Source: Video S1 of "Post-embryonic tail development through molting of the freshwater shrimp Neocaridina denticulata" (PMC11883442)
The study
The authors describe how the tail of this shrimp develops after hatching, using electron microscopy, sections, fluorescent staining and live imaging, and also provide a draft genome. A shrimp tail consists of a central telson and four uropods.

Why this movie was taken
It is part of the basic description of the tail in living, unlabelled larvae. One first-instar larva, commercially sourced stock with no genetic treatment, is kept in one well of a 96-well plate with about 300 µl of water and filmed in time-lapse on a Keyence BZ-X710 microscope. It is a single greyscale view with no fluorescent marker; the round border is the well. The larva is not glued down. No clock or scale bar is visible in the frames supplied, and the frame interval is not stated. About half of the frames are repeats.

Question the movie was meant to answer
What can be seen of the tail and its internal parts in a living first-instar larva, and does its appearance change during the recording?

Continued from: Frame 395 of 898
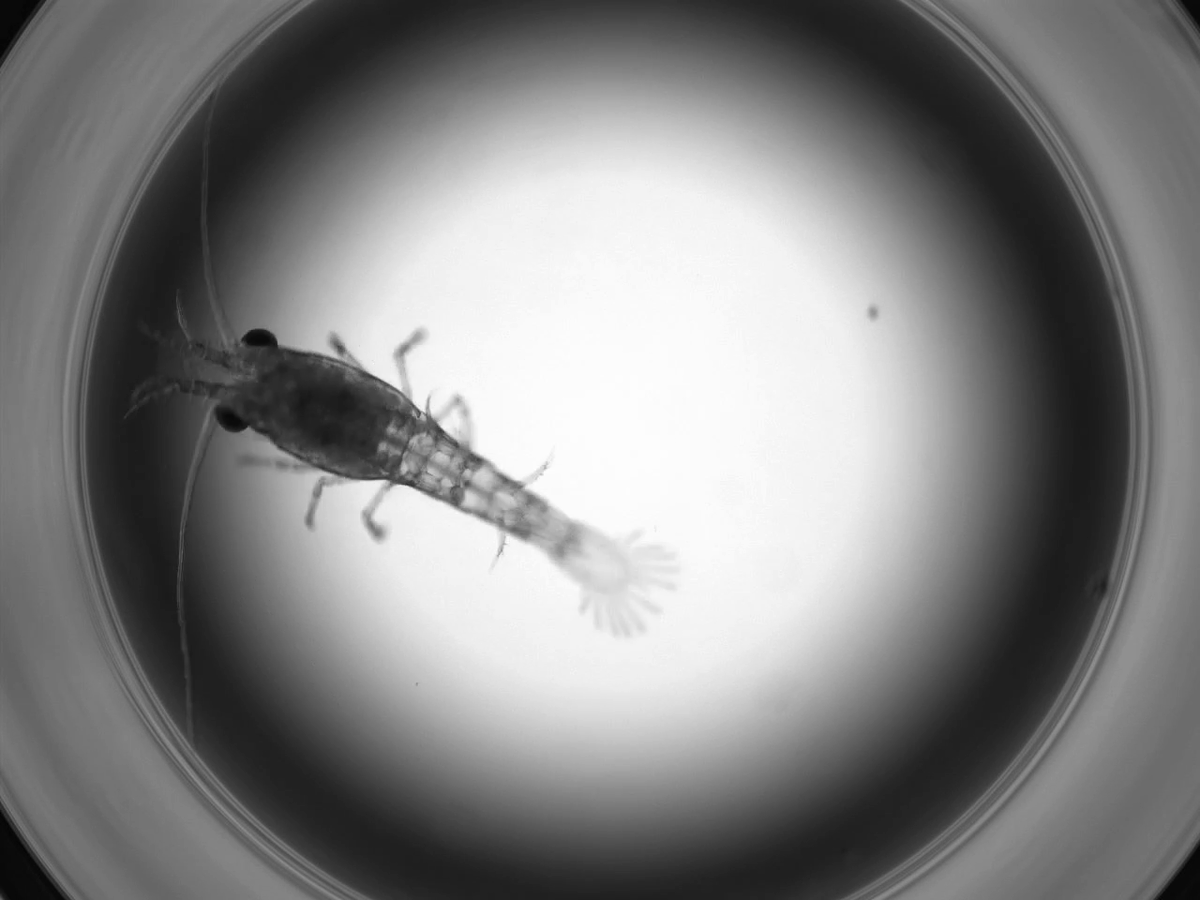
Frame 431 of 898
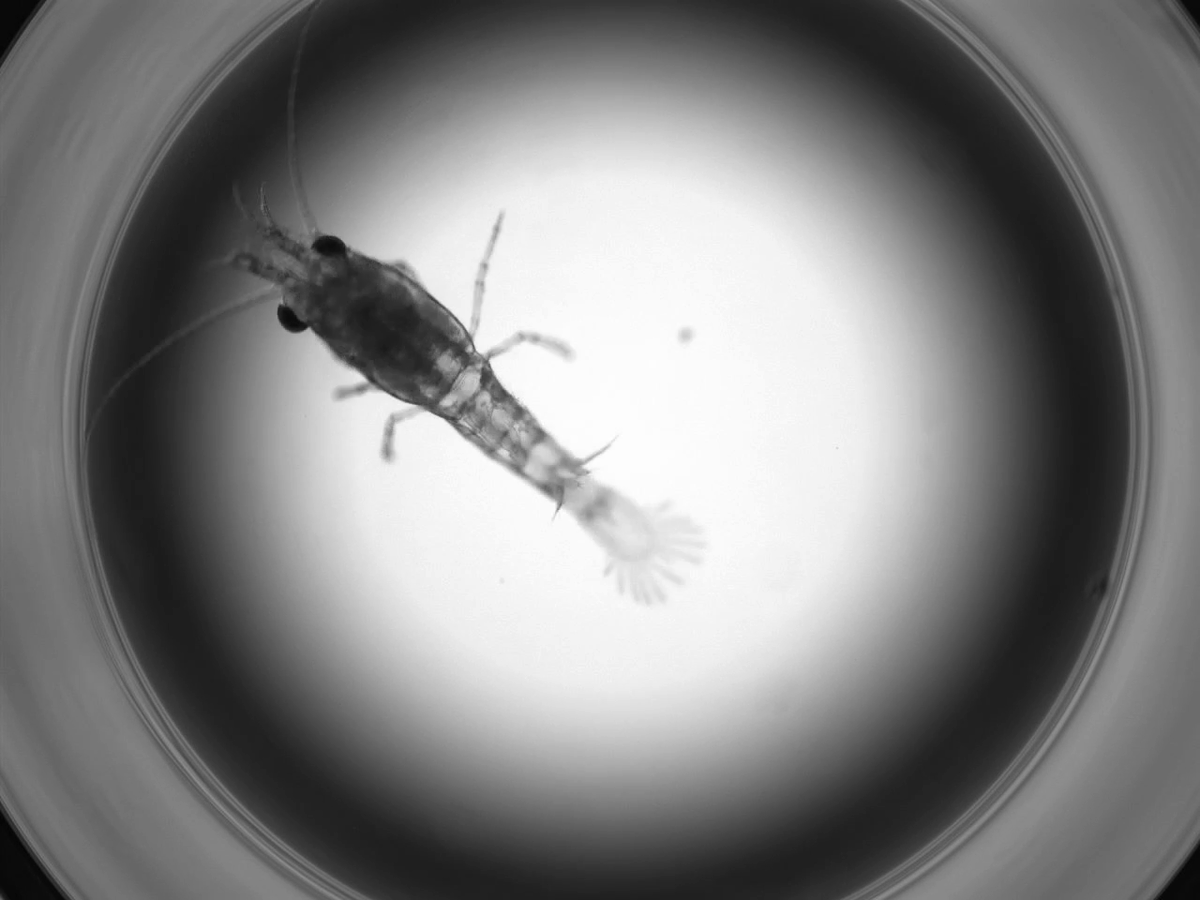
The larva is still alternating standing with brief paddling, and its abdominal segments do not stroke in unison. It first stands with legs spread and pleopods tucked. It then swings level with a rear pair projecting from both flanks, while the front segments stay pale; soon the front pleopods show instead and the legs curl in. After another stand it rolls, exposing front pleopods on one flank, then rights itself, backs away from the wall and again extends a rear pair. This front-rear alternation supports a phase lag between segments, though the frames are too sparse to give its direction.

A suspended particle beside the tail stays almost still during the first stand, then drifts headward in small, fairly steady steps as paddling resumes, without passing the animal. The strokes probably stir the small well, with return flow beside the larva, although passive drift is possible.

Briefly sharp during the first stand, the telson is the same oval plate with radiating setae and basal pigment, and no uropod outline is resolved.

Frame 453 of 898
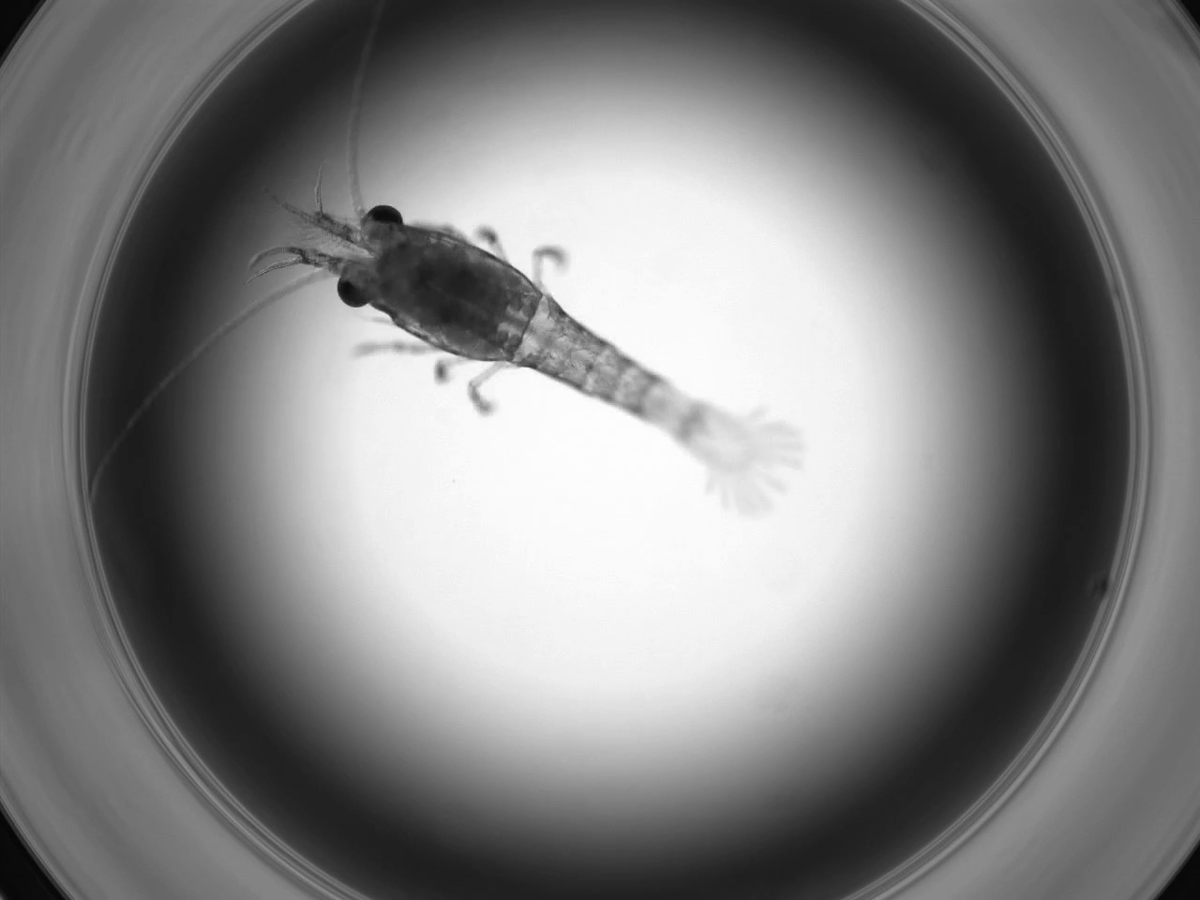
The larva is still paddling in bursts, with its abdominal limb pairs overlapping in time rather than simply taking turns. The rear pair projects first, then a pair further forward as the larva nears the wall; after a short spell with pleopods tucked, fringed limbs from at least two segments stand out together. This corrects the strict front-rear alternation I implied: a lag shorter than half a stroke could produce both patterns, smoothing thrust as one segment takes over from the next. These frames still cannot give the wave's direction.

Between strokes the larva rolls, its legs gathering on one flank while the rear abdomen and tail lose focus, then levels. It also retreats from the wall by up to about a quarter of a body length between images. A long antenna sweeps back and returns; its fine rings show a jointed flagellum, probably probing by touch. What may be the earlier particle shifts tailward to lie over the telson, against its previous headward drift, so the well's flow probably varies.

The larva ends with pleopods tucked and legs hooked. The telson remains one fringed plate.

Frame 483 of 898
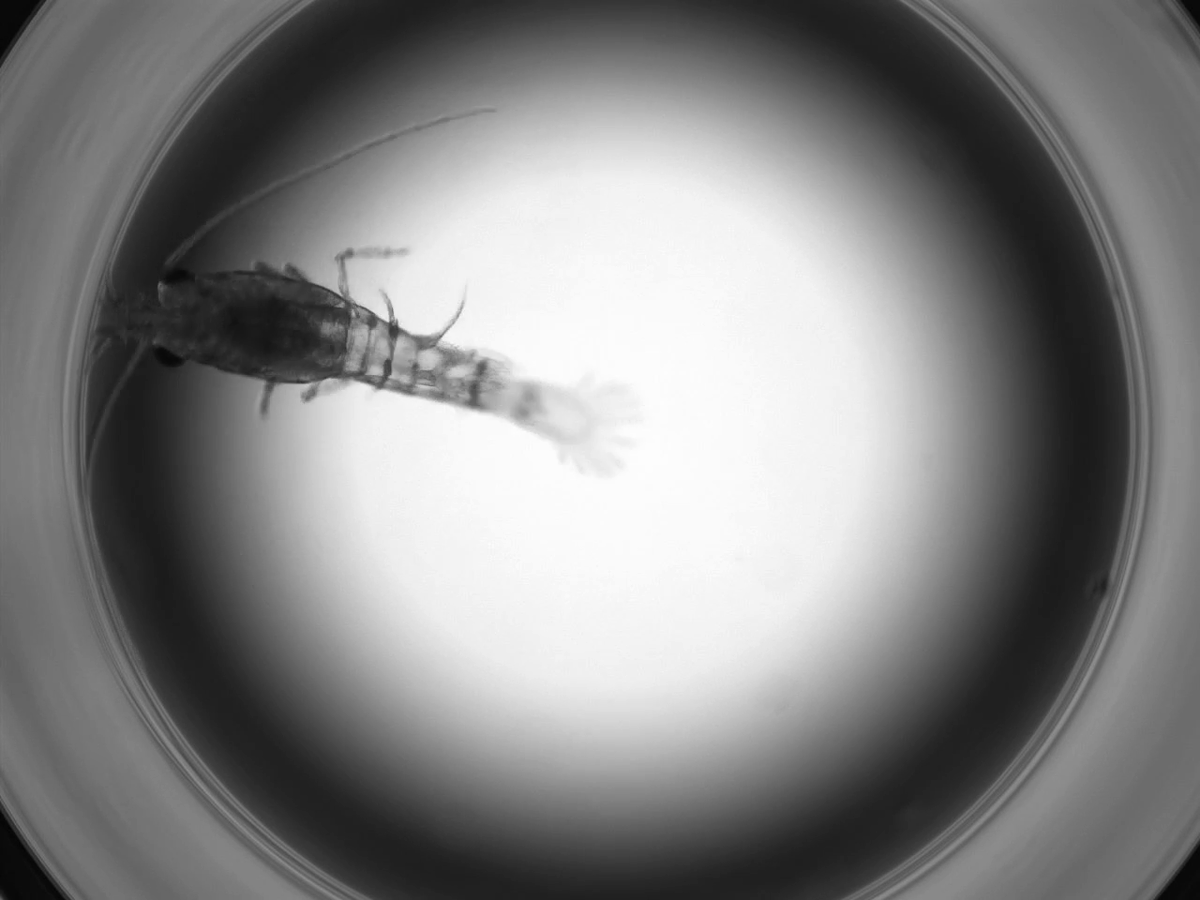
The larva drives itself up to the well wall and keeps paddling there, so the wall probably takes up some of its thrust. It leaves its stand with a rear pleopod pair spread, then rolls and shows several pleopods along one flank. After a brief tuck, front and middle limbs project on that flank again as the head ends against the wall. One eye overlaps the carapace, so a mild roll probably explains the one-sided view. Dark bands across the front abdomen run directly into these limbs, further supporting the limb-base reading.

One antenna swings from ahead to along the flank and forward again several times, and late in the bout the other trails along the opposite flank in turn. Alternation of this kind is more likely active sweeping than simple bending by the wall, though contact could still shape each swing.

The tail moves in and out of focus both times the pleopods are out, so its probable pitching is not tied simply to limb extension. When sharp, the telson is an oval plate with marginal setal marks and paired basal pigment spots. No separate uropod or setal change is resolved.

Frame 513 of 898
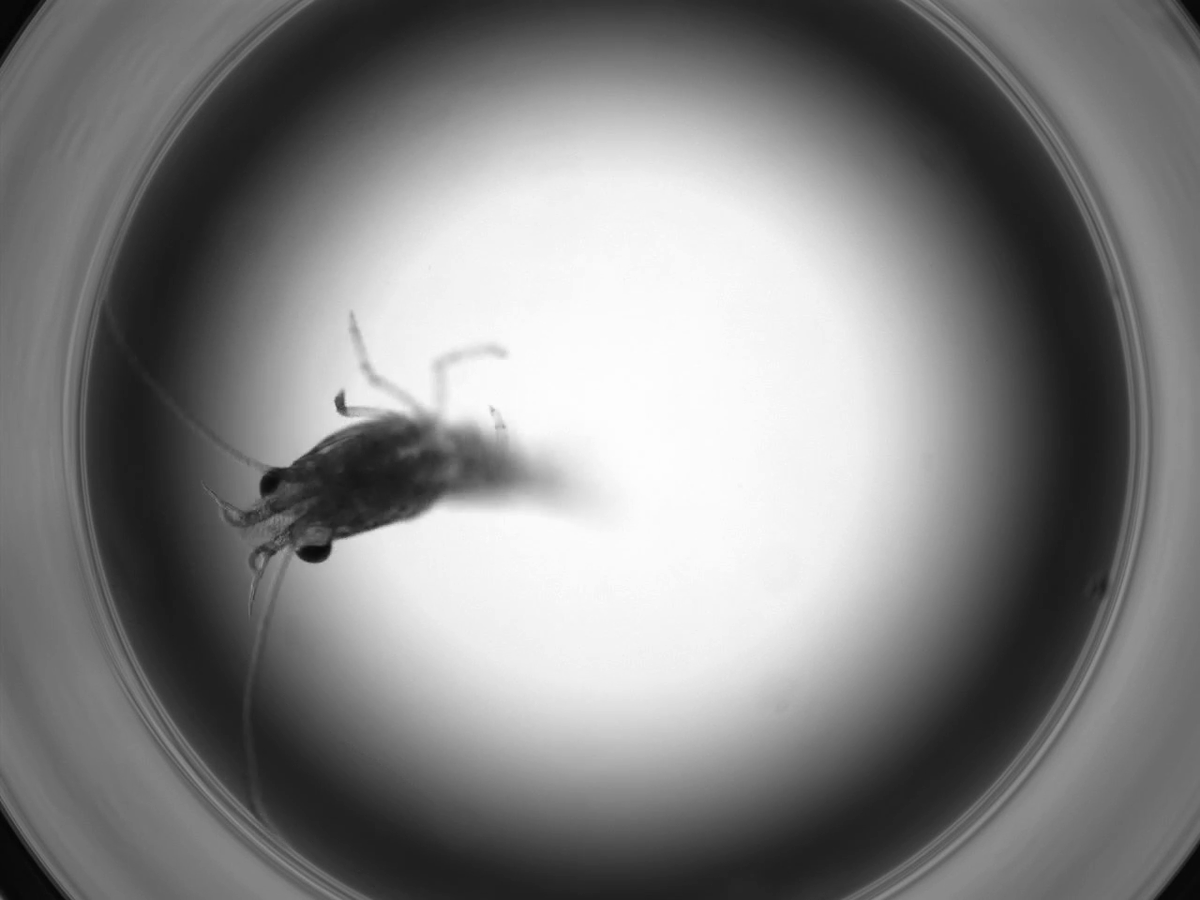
The larva leaves the wall, returns to paddle along it, then breaks off in a posture not seen before. It first stands with legs spread and pleopods tucked, then extends a rear pair while still standing. Next it rolls against the wall with pleopods out on one flank and swings round to a new heading as a rear pair spreads again.

At the end the rear body drops out of focus and shortens in view while the head is still at the wall; the head then moves back by about a sixth of a body length and is sharp, but the abdomen blurs progressively toward a tail that is almost lost. The abdomen looks more shortened than the carapace, so it has probably bent out of the focal plane at the thorax-abdomen joint rather than merely pitching with a rigid trunk. Flexor contraction could do this, and a backward shift during flexion is what a weak tail flip would give, but the larva has already made backward shifts this large with a straight abdomen, so steering or posture fits as well. My picture of a nearly straight abdomen may therefore not hold throughout.

When last sharp, the telson was still a single fringed plate; its final disappearance is focus loss.

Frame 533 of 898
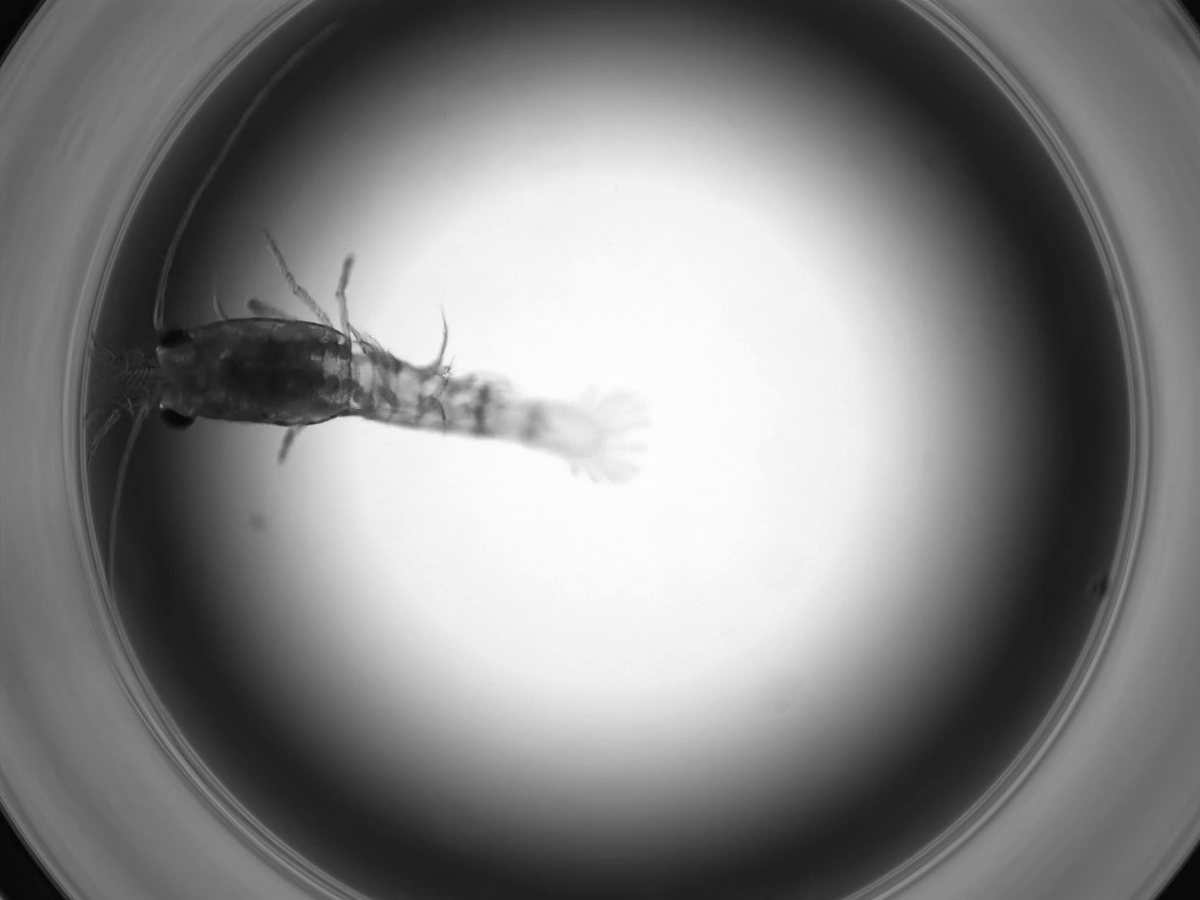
The larva restores its extended abdomen after the bend, settles by the wall, then starts paddling again. The abdomen first lengthens in view and swings across to the other side, its front segments sharp but its tail still blurred; soon the whole trunk lies level. Abdominal extensors probably do this, helped by the larva tilting back down. The head hardly retreats as the abdomen lengthens. That does not rule out a preceding tail flip, because in crayfish the flexion gives the main thrust and re-extension only a separate, downward force (PMC11288282). The slow return over several images looks more like posture or steering than repeated escape flips.

The larva then stands with pleopods tucked. In one short bout, paired dark limb bases appear across the mid-abdomen, and one antenna sweeps back along the flank; it then backs off and stands again. It ends with its head at the wall, pleopods out on one flank and tail blurred, as in its earlier rolls.

While sharp, the telson is the same oval plate with separate radiating setae and paired basal pigment. Bending has left no visible change, and no uropod outline is resolved.

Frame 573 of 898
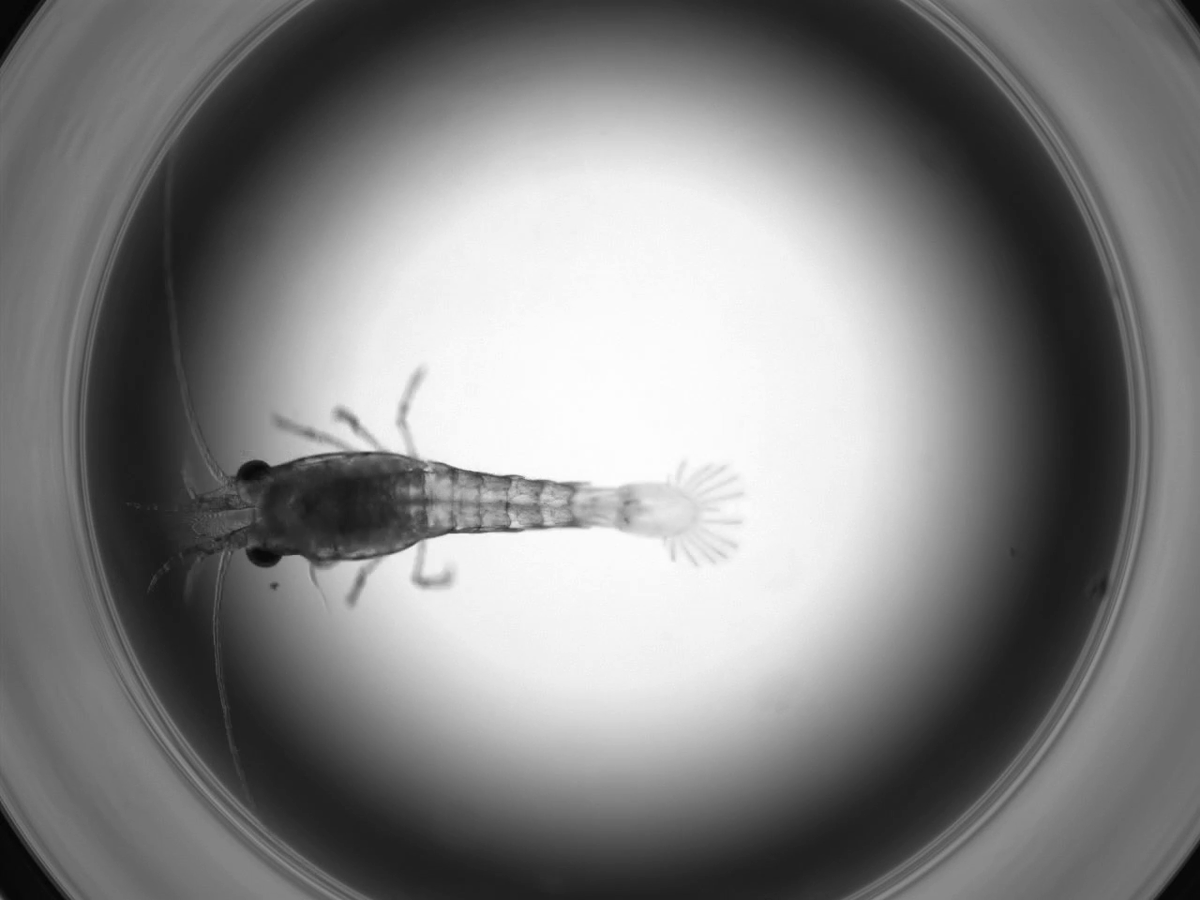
The larva backs off the wall to stand, then swims back to it, now tilting end to end as it paddles. It levels out, tucks its pleopods and holds nearly still while individual legs refold on both flanks. It then rows with paired pleopods projecting from the rear abdomen, head sharp and tail blurred. Next the focus reverses: head and thorax blur against the wall while the rear abdomen and telson sharpen, and the legs no longer show beside the body. The trunk stays straight and about as long in view, so whole-body pitch fits better than abdominal bending here. The wall blocking the head while the pleopods push is a possible cause.

During this tilt, fringed limbs project at the front and rear of the abdomen with paler segments between, again consistent with a lag between pairs. The larva then backs off and stands again.

When sharp, the telson is the same oval plate, with separate setae, marginal marks and basal pigment; no uropod outline is resolved.

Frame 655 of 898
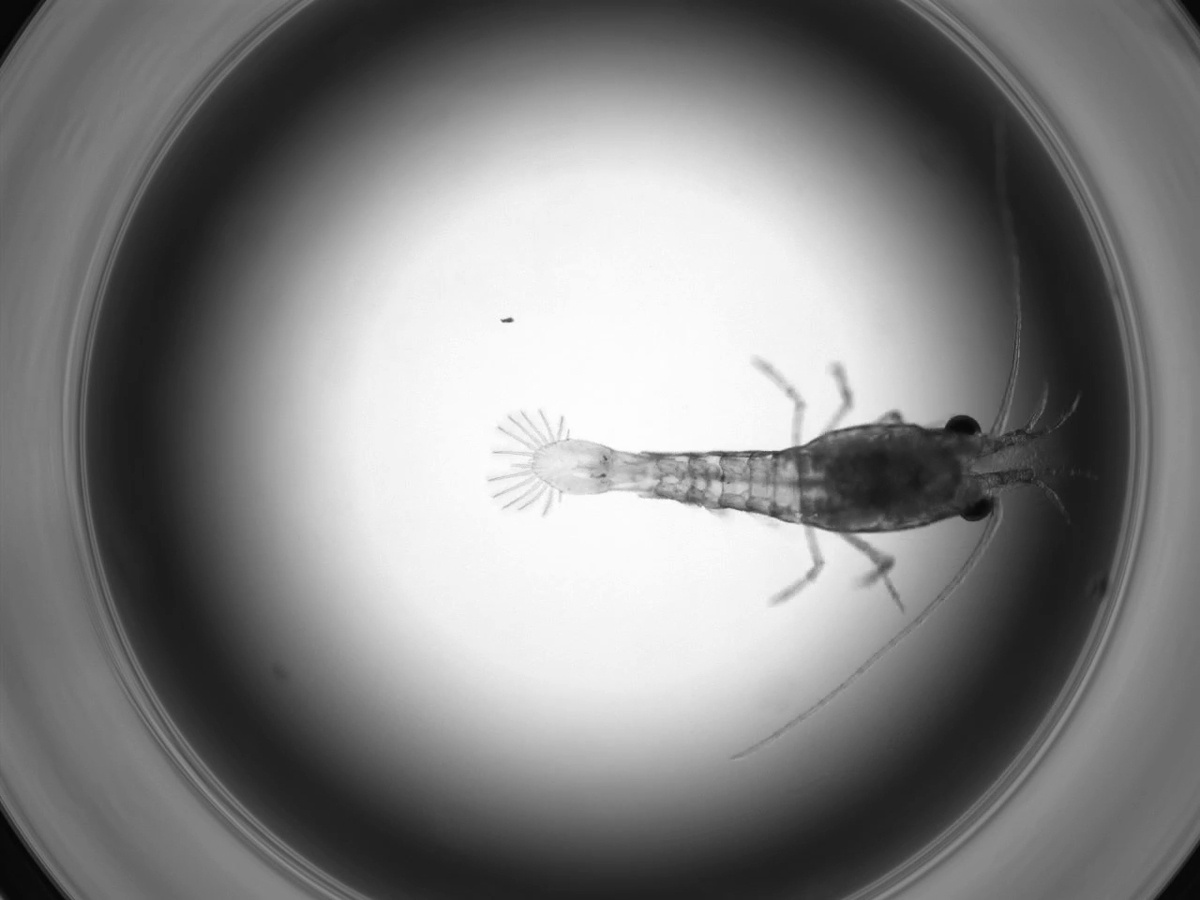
The larva has turned paddling into its longest visible trip, travelling around the well and ending near the opposite wall. It first rolls against the original wall with pleopods exposed, and there the abdomen bends at an angle to the thorax while its rear half and tail blur out of the focal plane. The next view shows it extended again, so this bend was brief. After a stand beside the wall, it swings its trunk away in two turns. As a rear pair spreads it heads into another part of the wall, next lies along it, then bends once more at the thorax-abdomen joint as it comes away, tail blurred, before straightening toward the far side with a rear pleopod still out. Each new position lies roughly ahead of the last, so forward pleopod rowing, with abdominal bends for turning, fits better than a backward tail flip. Wall-following by touch is likely, with one antenna held inward while the body lies alongside, but the curved wall could also simply deflect it.

It ends standing, pleopods tucked and legs spread, one antenna trailing along its flank. The telson emerges unchanged and sharp: an oval plate with separate setae and basal pigment spots, no uropod outline resolved. Even this longer swim used the single-plate tail.

